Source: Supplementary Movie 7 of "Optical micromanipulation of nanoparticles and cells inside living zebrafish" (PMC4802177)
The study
The authors aim an infrared (1,064 nm) laser trap into living, anaesthetised, transparent zebrafish larvae, and test whether injected particles, bacteria and the fish's own cells can be held or moved, and how they interact.

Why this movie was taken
It is part of the tests on the fish's own cells. The larva is Tg(mpeg1:mcherry), in which macrophages are fluorescent (shown yellow-orange). The field is in the caudal vein and contains two macrophages. Red dots are injected particles. Vessel walls and unlabelled blood cells are not visible in this confocal fluorescence view, and the trap itself is not marked. The operator can steer the laser beam relative to the fish, or keep the trap still and move the whole stage with the fish, horizontally or axially; a stage move shifts everything fixed to the fish and can change its focus. Single panel; total length given as 1 min 39 s; no clock or scale bar is seen in the first and last frames.

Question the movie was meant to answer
How does each macrophage respond, in position and shape, when the trap or the stage is moved?

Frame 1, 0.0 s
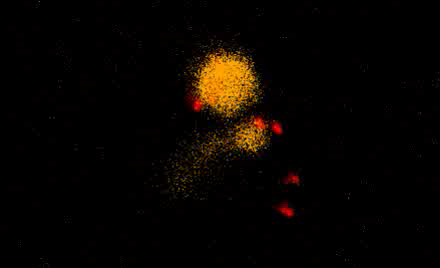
Macrophages in the larval caudal vein work at the interface between blood and endothelium: in other studies of zebrafish larvae, they hold on to the vessel wall through adhesion receptors linked to actin, extend protrusions, and take up particles from the circulation. The mpeg1 promoter drives mCherry in these cells, so the signal reports the cell body and its thicker extensions, while the endothelium and blood cells remain unseen. The infrared trap pulls on material that refracts light more strongly than its surroundings, with forces typically in the piconewton range. It therefore tests anchorage: a loosely held cell could follow the trap, whereas a firmly attached one should stay with the tissue and perhaps stretch.

At the start, the two macrophages differ in form. One is compact, rounded and strongly fluorescent, with no obvious protrusion. Its neighbour has a smaller body continuous with a faint, broad extension, suggesting a polarised, spread cell, probably attached to the wall, although part of it may simply lie out of focus. Injected particles lie beside both cells, and two more lie apart from them; contact or overlap here does not prove uptake. A single frame cannot show whether either macrophage is trapped, and roundness alone does not establish that a cell is free.

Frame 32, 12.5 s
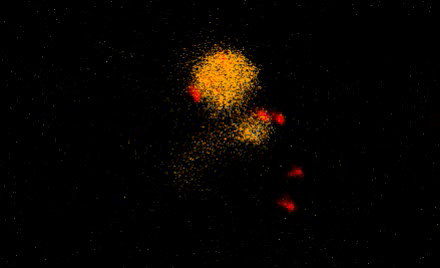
Neither macrophage clearly changes position relative to its neighbours. Both cells and the surrounding injected particles make nearly the same slow shift, about a tenth of the compact cell's diameter over the interval, as expected if the tissue or stage drifts and carries them together. The particles are the only landmarks here, so this fits anchorage of both cells but does not prove it; no trap pull can be identified yet.

The compact macrophage stays round and about the same size, with no new protrusion, and its neighbour keeps its small body and faint extension. Actin-driven reshaping of macrophages often takes tens of seconds to minutes, so little change over 12 s says little about their ability to respond. The mCherry signal becomes slightly weaker and grainier in both cells, probably through a slight focus change or bleaching rather than shrinkage.

The particle at the compact cell's edge changes outline and shifts slightly along that edge. It may be turning or changing depth; uptake is not shown.

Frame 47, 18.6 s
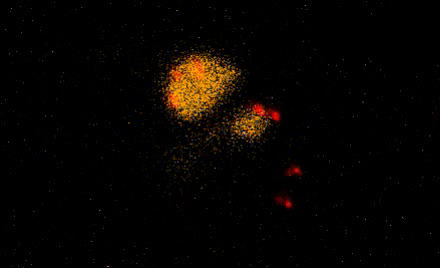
The compact macrophage now moves independently of the tissue, so its anchorage is looser than the shared drift suggested. From about 15 s it slides sideways past its neighbour, covering roughly 0.4 of its diameter by 18.6 s, while that neighbour and the outlying particles barely shift. A stage move alone should carry all of them together. Macrophages on the larval zebrafish heart crawl at about 2 micrometres per minute (PMC7604347), far too slowly for this, so an external force is likely: most probably the trap, although blood flow could also push the cell. A particle seen near the cell in only one scan, at 17.8 s, suggests that loose material is still moving nearby.

As it moves, the round cell becomes asymmetric and about 1.3 times longer than wide, with a blunt corner on its trailing side. Remaining adhesions may be holding that side back while the cortex yields, but drag or a tilt in depth could look similar; both cells also dim slightly by 14.5 s, so focus changes a little as well. The particle at its edge travels with it, and further particle signal becomes clearer over the cell body, consistent with bound or ingested particles turning into focus.

The neighbour keeps its position and faint extension, as expected of an attached or untrapped cell.

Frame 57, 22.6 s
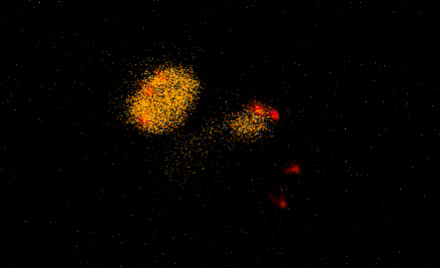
The compact macrophage travels faster and regains a smooth outline, as though something holding it back is giving way. It moves a little over half a diameter further in the same direction, and most of that distance falls in the last two seconds. The trailing corner is blunter by 19.8 s and gone by 22.6 s, leaving a smooth oval. This order fits the earlier idea of adhesions letting go, but the cell does not round up: it is about 1.4 times longer than wide, if anything longer than before. A pull along its path, or rotation bringing another profile into focus, could keep it oval. For a typical macrophage size, this is roughly micrometres per second, far beyond normal crawling, so the trap remains the likeliest driver, though flow is not excluded.

Three particle signals travel with this cell in the same order, strengthening the case for bound or ingested particles. Their slight inward shift suggests a small roll or tilt.

The neighbour stays beside the outlying particles, and its faint extension is not dragged along, so no mechanical link between the two macrophages is evident.

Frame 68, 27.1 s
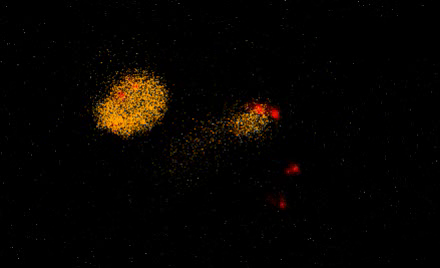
The compact macrophage is carried about another half diameter away from its neighbour, in uneven steps: brisk just before 24 s, slow until about 26 s, then brisk again. Stepwise steering of the trap would produce this, as would remaining adhesions that catch and release. A cell adrift in flowing venous blood would normally be swept off much faster, so something probably still restrains or guides it, whether trap, wall contacts or both.

The cell stays a compact oval with no stretched tail, so any remaining hold is too weak to deform it visibly. Thin membrane tethers carry little mCherry and could go unseen. The particle signal at its leading end fades away while the other two persist and shift inward, supporting a slow roll or tilt; the faded particle has probably left focus, though detachment is possible.

The neighbour, its extension and the outlying particles hold position, so this is not a stage move.

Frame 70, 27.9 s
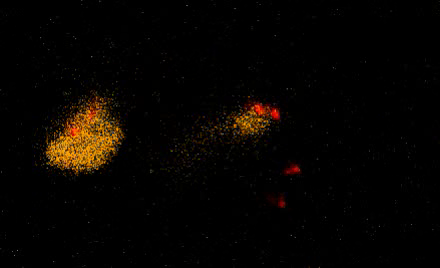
The compact macrophage lurches almost a full diameter farther from its neighbour, the largest step so far, and all of it appears between 27.5 and 27.9 s. For a typical macrophage, that is probably ten micrometres or more per second, so the cell is being carried passively. A quick trap movement or sudden release of a wall contact could do this, as could a pulse of blood flow. The apparent pause beforehand may be the same scan shown twice, so true speed is uncertain.

The cell loses its smooth oval outline. A fainter taper rises from its partly trailing side, and the two particle signals there sit about half as far apart again. Local stretching by residual adhesion or drag fits, which would soften the earlier view that any hold is too weak to deform the cell; roll, or movement during the scan, could also produce this shape.

The neighbour and outlying particles stay put, again ruling against a lateral stage move.

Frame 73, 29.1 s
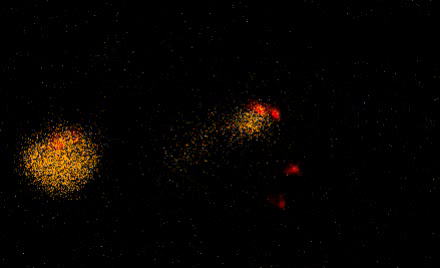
The compact macrophage is carried on by nearly half a diameter, diagonally away from its neighbour, and is round again with no taper. The taper sat mostly on the trailing side, so a remaining adhesion could have stretched the cell and then given way, letting cortical tension pull it back. The two particle signals draw closer as the taper disappears, so shape and particle spacing recover together.

The cell appears frozen until 28.7 s because one scan is repeated, so its actual pauses and speed are unresolved. Scan distortion now looks at least as likely as stretching for the earlier taper: a cell displaced during line-by-line scanning would be sheared and its particles spread apart, then look normal once slower. The taper is therefore weak evidence for adhesion.

The neighbour and outlying particles stay put, so the force still acts on the compact cell alone. Trap steering remains likeliest, though flow could contribute.

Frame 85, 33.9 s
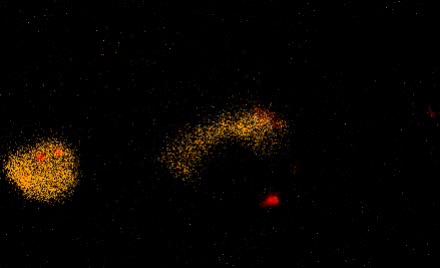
The compact macrophage is displaced in depth as well as sideways, then comes back into focus when the imaged level of the tissue changes. Until 33.1 s it wanders unevenly, ending about a third of a diameter farther from its neighbour. Over the same seconds its mCherry falls by roughly a third while the neighbour's body dims much less, so the compact cell is probably leaving the focal plane on its own; whether the trap, flow or a sloping wall carries it there is not shown.

By 33.9 s the neighbour shows a broad, curved body where only a faint extension was seen. Its particles dim, one outlying particle almost vanishes, another brightens and a new one appears, with little lateral shift. So many simultaneous changes fit an axial stage move far better than a macrophage spreading within a second. In that same scan the compact cell regains its brightness, with its particles sharper. A cell held in a trap fixed relative to the optics should keep the same focus while the fish moves, so this recovery does not show holding in depth. The cell may have been moved back with the tissue, or drawn back by the trap at the same moment.

The neighbour's "smaller body" was therefore partly an optical section: it is an elongated, curved cell, probably lying along the vessel wall and moving with the tissue.

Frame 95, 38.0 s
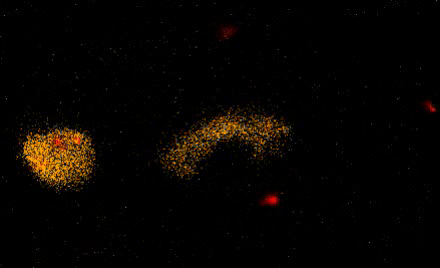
The compact macrophage reverses, moving back toward its neighbour by roughly a quarter of its diameter, nearly all of it after 36.8 s. Steady venous flow would not readily turn a cell around, so trap steering gains support, although recoil of an unseen membrane tether or a flow fluctuation could also do this. Its two particles keep their spacing and travel with it, so it is carried with little roll. Its blunt corner was already present before the reversal and may reflect uneven cortical tension or wall contact, not a new response.

Before that, by 35.2 s, the neighbour's particles fade, a new outlying particle appears and another sharpens, with little lateral shift. This suggests a further axial stage move. The compact cell again keeps its size and particles in view, consistent with being held in depth while the tissue moves, though its thickness could still explain this.

The neighbour now shows an even, curved body that stays put, probably following the curve of the vessel wall. I see no sign that it responds actively to the moving cell.

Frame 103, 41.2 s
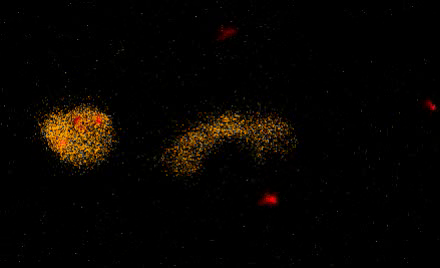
The compact macrophage keeps travelling back, covering about 0.4 of its diameter in three nearly equal steps, one per fresh scan. Its path gradually turns from heading mostly toward its neighbour to running more obliquely past it. Recoil of a stretched tether should slow along a line toward its anchor, so this steady, curving path weakens that alternative and favours a steered trap, though a fluctuating flow is not fully excluded. For a typical macrophage this is still about a micrometre or more per second, too fast for crawling.

The cell stays compact, without a tail or protrusion, and its two main particles keep nearly the same spacing and orientation, so it is carried almost as a rigid body. A third particle signal sharpens near its trailing side, probably through a slight tilt or depth change rather than new uptake.

The neighbour and outlying particles hold position and focus, so no stage move is evident. The neighbour's curved body shows no active response to the approaching cell.

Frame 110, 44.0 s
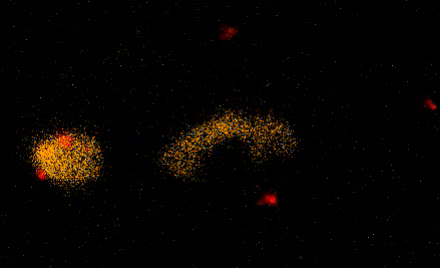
The compact macrophage is turned around a second time, which further supports trap steering over steady flow or tether recoil. It first continues slightly toward its neighbour until 42.8 s. By 43.2 s one side of the cell is displaced along the new direction while the opposite side barely moves, and by 44.0 s the whole cell has gone about a third of its diameter farther, now away from its neighbour.

The brief elongation at 43.2 s could mean that one side was pulled before the rest followed. Displacement during the line-by-line scan is at least as likely, because the cell is compact, even slightly flattened, one fresh scan later. Its particles do not fully return to their former spacing: one reaches the leading edge while two upper signals become one bright and one faint, suggesting a roll or tilt. The edge particle briefly projects beyond the mCherry outline, so it is probably surface-bound rather than deeply ingested.

The neighbour and outlying particles stay put, and the neighbour shows no response.

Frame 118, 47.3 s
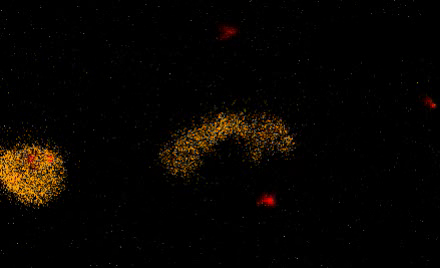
The compact macrophage is carried steadily away from its neighbour after the second turn, still as a passive load. It moves only about a tenth of its diameter in the first fresh scan, then roughly a quarter in each of the next two, until its leading side leaves the field. Accelerating trap steering fits best, but flow in this same direction could contribute. The slightly flattened cell becomes rounder without a trailing tail, so no remaining attachment visibly holds it back.

The particle at its leading edge sits just outside the mCherry outline by 45.3 s, dimmer and with a small gap, and is no longer visible there by 46.1 s. It was therefore probably loosely bound to the surface or to a thin, unseen extension; it may have come off, or simply moved out of focus. At the same time, the bright upper signal gives way to two weaker ones, suggesting further roll or a depth shift, not necessarily particle loss.

The neighbour keeps its curved body, and the outlying particles stay put: neither a lateral stage move nor a response by the neighbour is evident.

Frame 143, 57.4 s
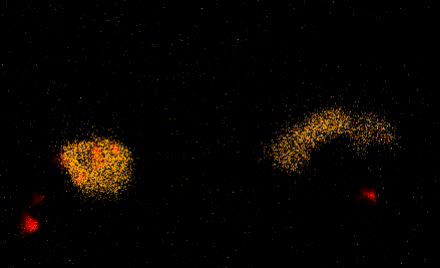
The compact macrophage is turned around a third time, then moves with its surroundings. It is carried farther from its neighbour until almost out of view at 50.5 s, and is back by more than half its diameter at 52.5 s. It then shifts about a quarter-diameter across that path by 54.1 s and stays roughly there until 55.8 s. The neighbour barely moves, so this is still force on one cell, most likely from a steered trap.

By 57.4 s both macrophages and the particle below the neighbour shift sideways together by about 1.5 cell diameters, as in a stage move. A cell held in a stationary trap should have stayed behind, so the trap was probably moved along or had lost its hold, leaving wall contacts to carry the cell. Shifting the scanned area would also move everything together, whether or not the cell was trapped. The compact cell's extra shift of about a third of a diameter back across favours some remaining independent force.

Before this move the upper outlying particle brightens strongly, and a dimmer stretch separates a small lobe at one end of the neighbour. Both fit a slow drift in depth. That particle is then absent from its expected place at 57.4 s, so focus probably changed again, unless it detached.

Particle signal again projects from the compact cell's far edge, making the earlier suggestion of detachment less likely. The neighbour stays curved, moving with the tissue without visible response.

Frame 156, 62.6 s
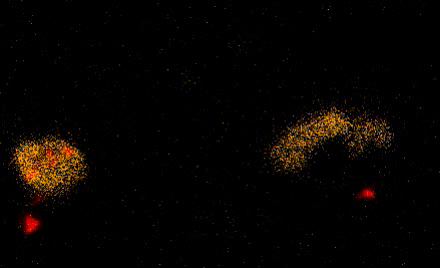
The compact macrophage is again pulled independently of the tissue, so the wall contacts proposed for the stage move are not holding it firmly. It moves about two-thirds of its diameter farther from its neighbour, while the neighbour and outlying particles stay put. Its path bows to one side by about a fifth of a diameter until 59.8 s, then curves back; travel is fastest around 60 s and slows by 62.6 s. Such a smooth curve fits trap steering better than steady flow, and suggests the trap kept the cell through the stage move or regained it.

The cell stays compact without a tail. Three particle signals keep a similar triangle, dimming and then sharpening, so tilt or depth change is likelier than substantial roll. The particle at its leading edge fades again by 59.8 s, so detachment remains unresolved.

A faint outlying particle stays in place as the macrophage's edge reaches it. The cell shows no capture of it; they may lie at different depths.

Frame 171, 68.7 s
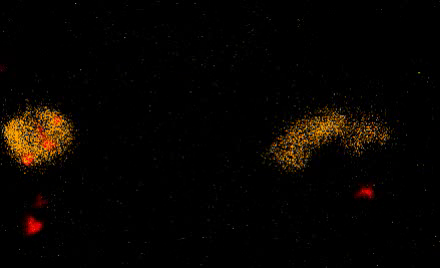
The compact macrophage reaches two outlying particles without picking either up, and is then pulled back again. It moves about a quarter of its diameter toward the brighter particle by 64.7 s, coming to its edge and overlapping the fainter one. By 65.5 s it has withdrawn about a third of a diameter, nearly pauses until 66.7 s, then retreats about another third by 68.7 s, also drifting slightly away from its neighbour. This uneven reversal fits steering of the trap, since steady flow would not turn the cell around.

Both outlying particles stay put after contact, so they are probably stuck to the wall or lie at another depth; the brief overlap was not uptake. The cell's own particle signals leave with it, strengthening the case that they are bound or ingested. During the retreat, two of them shift toward its trailing side, suggesting roll or tilt. No tail or protrusion forms.

The neighbour keeps its curved shape and place, with no visible response.

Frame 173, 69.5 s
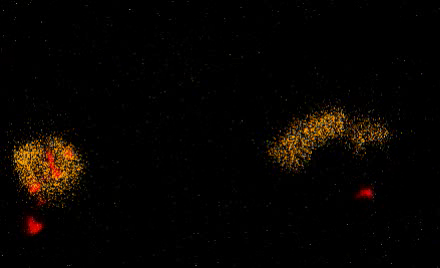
The compact macrophage is turned around yet again, pulled about half its diameter back toward the two outlying particles it had just left. The whole displacement appears in one fresh scan, so for a typical macrophage it travels at several micrometres per second. Such a quick return along nearly the same path is what back-and-forth trap steering would produce; steady flow would not, though a flow pulse remains possible.

The cell again reaches the fainter particle, which, like the brighter one, keeps its place. That supports their being stuck to the wall or at another depth, and contact alone is not uptake. The cell's own three particle signals travel with it in the same triangle, so there is little roll. They sit slightly closer together along the path and the central one looks drawn out, but movement during the scan could cause this. No tail or protrusion forms.

The neighbour stays in place without visible response. mCherry dims in the compact cell by about a fifth but not in the neighbour, so the moving cell itself probably tilts or changes depth. It was similarly dim when it last approached these particles, at 64.7 s.

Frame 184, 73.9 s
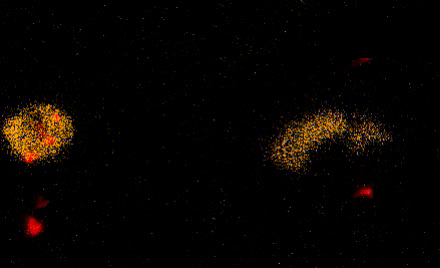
The compact macrophage is turned around again and pulled off the two outlying particles, moving about half its diameter in uneven steps. It first shifts only slightly sideways, then moves about a fifth of a diameter away by 71.9 s, slows, and covers another quarter by 73.9 s. Another stop-and-go reversal fits trap steering better than steady flow. Both outlying particles stay put once the cell clears them, so this contact also ended without capture.

A shallow notch on the cell's leading side at 71.9–73.1 s smooths into a slightly flattened oval by 73.9 s. The cortex may be yielding and recovering, but a small tilt would look similar; no tail forms. Three main particle signals travel along as a similar triangle, perhaps slightly rotated, consistent with bound or ingested cargo.

The neighbour keeps its curved shape and place. A particle appears beside it only at 73.9 s, more than half a diameter from where the outlying particle lost at the stage move would now lie. It is therefore probably a free particle crossing the imaged plane, a hint that loose material still moves there. The neighbour and the particle below it keep their brightness, so nothing suggests an axial stage move.

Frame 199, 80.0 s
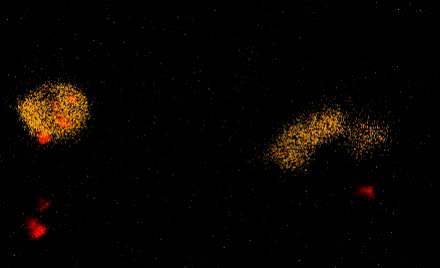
The compact macrophage is led away from the two outlying particles and back toward its neighbour, more gently than in the earlier reversals. It moves about a tenth of its diameter clear of the particles by 75.2 s, nearly stalls until 76.8 s, then turns diagonally and covers another quarter by 80.0 s. For a typical macrophage this averages somewhat under a micrometre per second, still fast for crawling; with no leading protrusion, slow trap steering fits best, though weak flow could contribute.

A shallow indentation on its shoulder persists to about 78 s, then softens, suggesting slow cortical yielding or a slight tilt. The particle at its trailing edge projects beyond the mCherry outline yet follows every step, so it is probably bound to the surface rather than merely nearby. The other particle signals keep their arrangement, so roll is small.

The neighbour and remaining outlying particles hold position. The particle below the neighbour dims slightly and the pale stretch between the neighbour's two lobes becomes a little paler, so the tissue is probably drifting slowly in depth. The particle that appeared at 73.9 s is gone by 74.8 s, as expected of a free particle passing through the plane.

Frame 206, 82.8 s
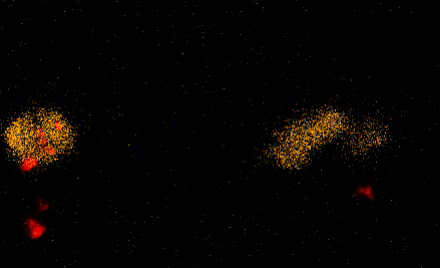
The compact macrophage is turned around again, pulled back toward the two outlying particles and slightly away from its neighbour by about 0.4 of its diameter. The edge nearest the outlying particles advances first at 80.8 s while the opposite edge barely moves; the whole cell then follows over the next two scans, going about a quarter of its diameter by 82.0 s and somewhat less by 82.8 s. Another abrupt reversal fits trap steering better than steady flow.

The cell looks stretched at 82.0 s, narrowing toward its leading edge and with a blunt corner on its trailing side, but is compact again at 82.8 s. Its edge particle appears elongated at the same moment, so displacement during the scan explains this more simply than adhesion or cortical yielding. A shallow cleft opposite the leading edge persists, probably a surface fold or tilt.

The edge particle follows every step, supporting surface binding, while the inner signals rearrange slightly, suggesting a small roll. The outlying particles are not yet touched. The neighbour keeps its place, while the gap between its two lobes and the particle below it dim further, more likely through slow drift in depth than through a response.

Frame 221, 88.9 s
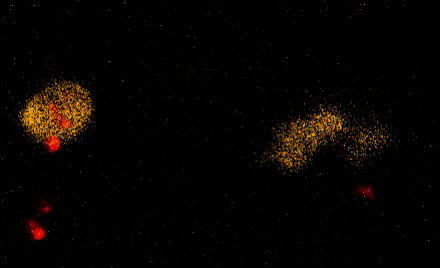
The compact macrophage is turned back before it reaches the two outlying particles, and is led away in two legs. It first moves nearly 0.4 of its diameter straight away from them by 84.9 s. In the next fresh scan it has turned and gone about a fifth of a diameter toward its neighbour; by 86.9 s it has almost stopped. This sharp turn, followed by a near halt, is what an operator steering the trap would produce; steady flow would not bend the path and then hold the cell there. Any pause at the corner itself falls between scans and is not resolved.

The cleft is deepest at 84.0 s, making the cell look two-lobed, then fills in as the cell becomes nearly smooth by 88.9 s. The inner particle signals dim over the same period and partly return, so a tilt or depth change explains this at least as well as relaxation of the cortex.

The edge particle trails on the first leg without separating, and slides slightly around the outline, consistent with surface binding and a small roll. The neighbour and outlying particles stay put, but the particle below the neighbour loses about a third of its brightness while the two near the compact cell do not, so the tissue there is probably still drifting or tilting out of focus.

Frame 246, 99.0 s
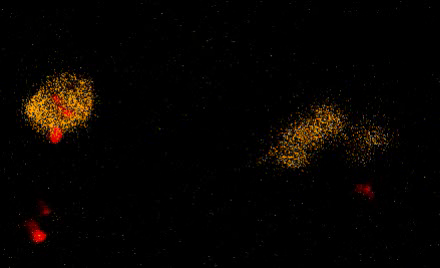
The compact macrophage is held almost still for about eight seconds, then shifts roughly an eighth of its diameter farther from the two outlying particles by 98.2 s. A parked trap, followed by a small steering step, fits best, although wall contact could also steady it. It remains a compact oval and grows no protrusion, and its edge particle moves with it, again supporting surface binding.

A free particle appears near the cell at 92.1 s. By 92.9 s that position is empty, and a dimmer particle signal sits beside the edge particle. If this is the same particle, the trap, flow or diffusion may have brought it to the cell, but its path was not resolved. The dim signal shifts around the cell margin through 97.4 s and is gone by 98.2 s, so it probably detached or left focus; brief contact is not uptake. That loose material moves here while the cell stays still suggests that something holds the cell.

The neighbour stays curved and in place, although the stretch between its two lobes is now much paler than either. The particle below it has also dimmed since about 75 s, so slow drift in depth explains this better than a response, though reshaping is not excluded. Over the movie, force mainly moves one loosely anchored macrophage, which turns from round to oval but forms no tail, while the other remains with the tissue.

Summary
Adhesion holds a macrophage to the vessel wall, while the trap and blood flow can carry it away; the movie compares two cells with different hold. Both share the tissue's slow drift at first. From about 15 s the compact macrophage slides past its neighbour, in steps that peak at 27.9 s, far too fast for crawling. It then reverses repeatedly (36.8–44, 50–52.5, 64–75 and 80–84 s), turns sharply and is held almost still (about 89–97 s). A steered trap explains this path better than steady flow, though flow may contribute. The cell changes from round to a compact oval as it starts to move and stays roughly oval, with at most brief tapers, notches and clefts, and carries several particles with it.

The neighbour is probably wall-attached. It appears first as a small body with a faint extension, then as an elongated, curved cell when focus changes at 33.1–33.9 s. It keeps its place in the tissue and moves visibly only when everything shifts, by 57.4 s.

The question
The movie answers this partly. The compact macrophage moves independently of its neighbour and particles fixed to the tissue, most probably with the trap, and finishes about four diameters away; compare 0.0, 27.9, 44.0 and 69.5 s. In shape it becomes lastingly oval, without a lasting tail; elongation and a changed view of the cell cannot be separated. The neighbour does not follow these movements. It shifts with a probable lateral stage move, or shift of the scanned area, by 57.4 s and changes optical section with a probable axial move at 33.9 s. The compact cell dims before that axial move and brightens with it, so holding in depth was not shown there; it does keep its brightness through the next focus change, by 35.2 s. Both cells moved together at 57.4 s, so holding in a stationary trap was not shown either. Because the trap is unmarked, cause and force remain inferred.

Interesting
1. Two neighbouring macrophages differ in apparent anchorage. The rounded cell may have fewer wall adhesions, or only it was trapped. I am confident of the different movement, not its cause. Trapping each in turn at the same power, with labelled endothelium and actin or integrin reporters, would test this.

2. The compact cell carries some particles but leaves others behind after reaching or overlapping them (64–74 s). Those left may be stuck to the wall or at another depth. Other particles flash up in single scans (17.8, 73.9, 92.1 s), so loose material still moves nearby. Lack of capture is clear; true contact is not. Fast three-dimensional imaging with a membrane label, and pH-sensitive particles to report uptake, would decide.

3. The neighbour's curved body is nearly even at 38 s, but a dimmer stretch near one end is visible from the mid-40s and grows paler to the end, separating a smaller lobe. The particle below the neighbour also dims after about 75 s, and another particle brightened from 44 to 55 s, so slow drift in depth is the likelier cause; slow reshaping is not excluded. Depth stacks before and after trapping, with an untrapped control, would distinguish these.

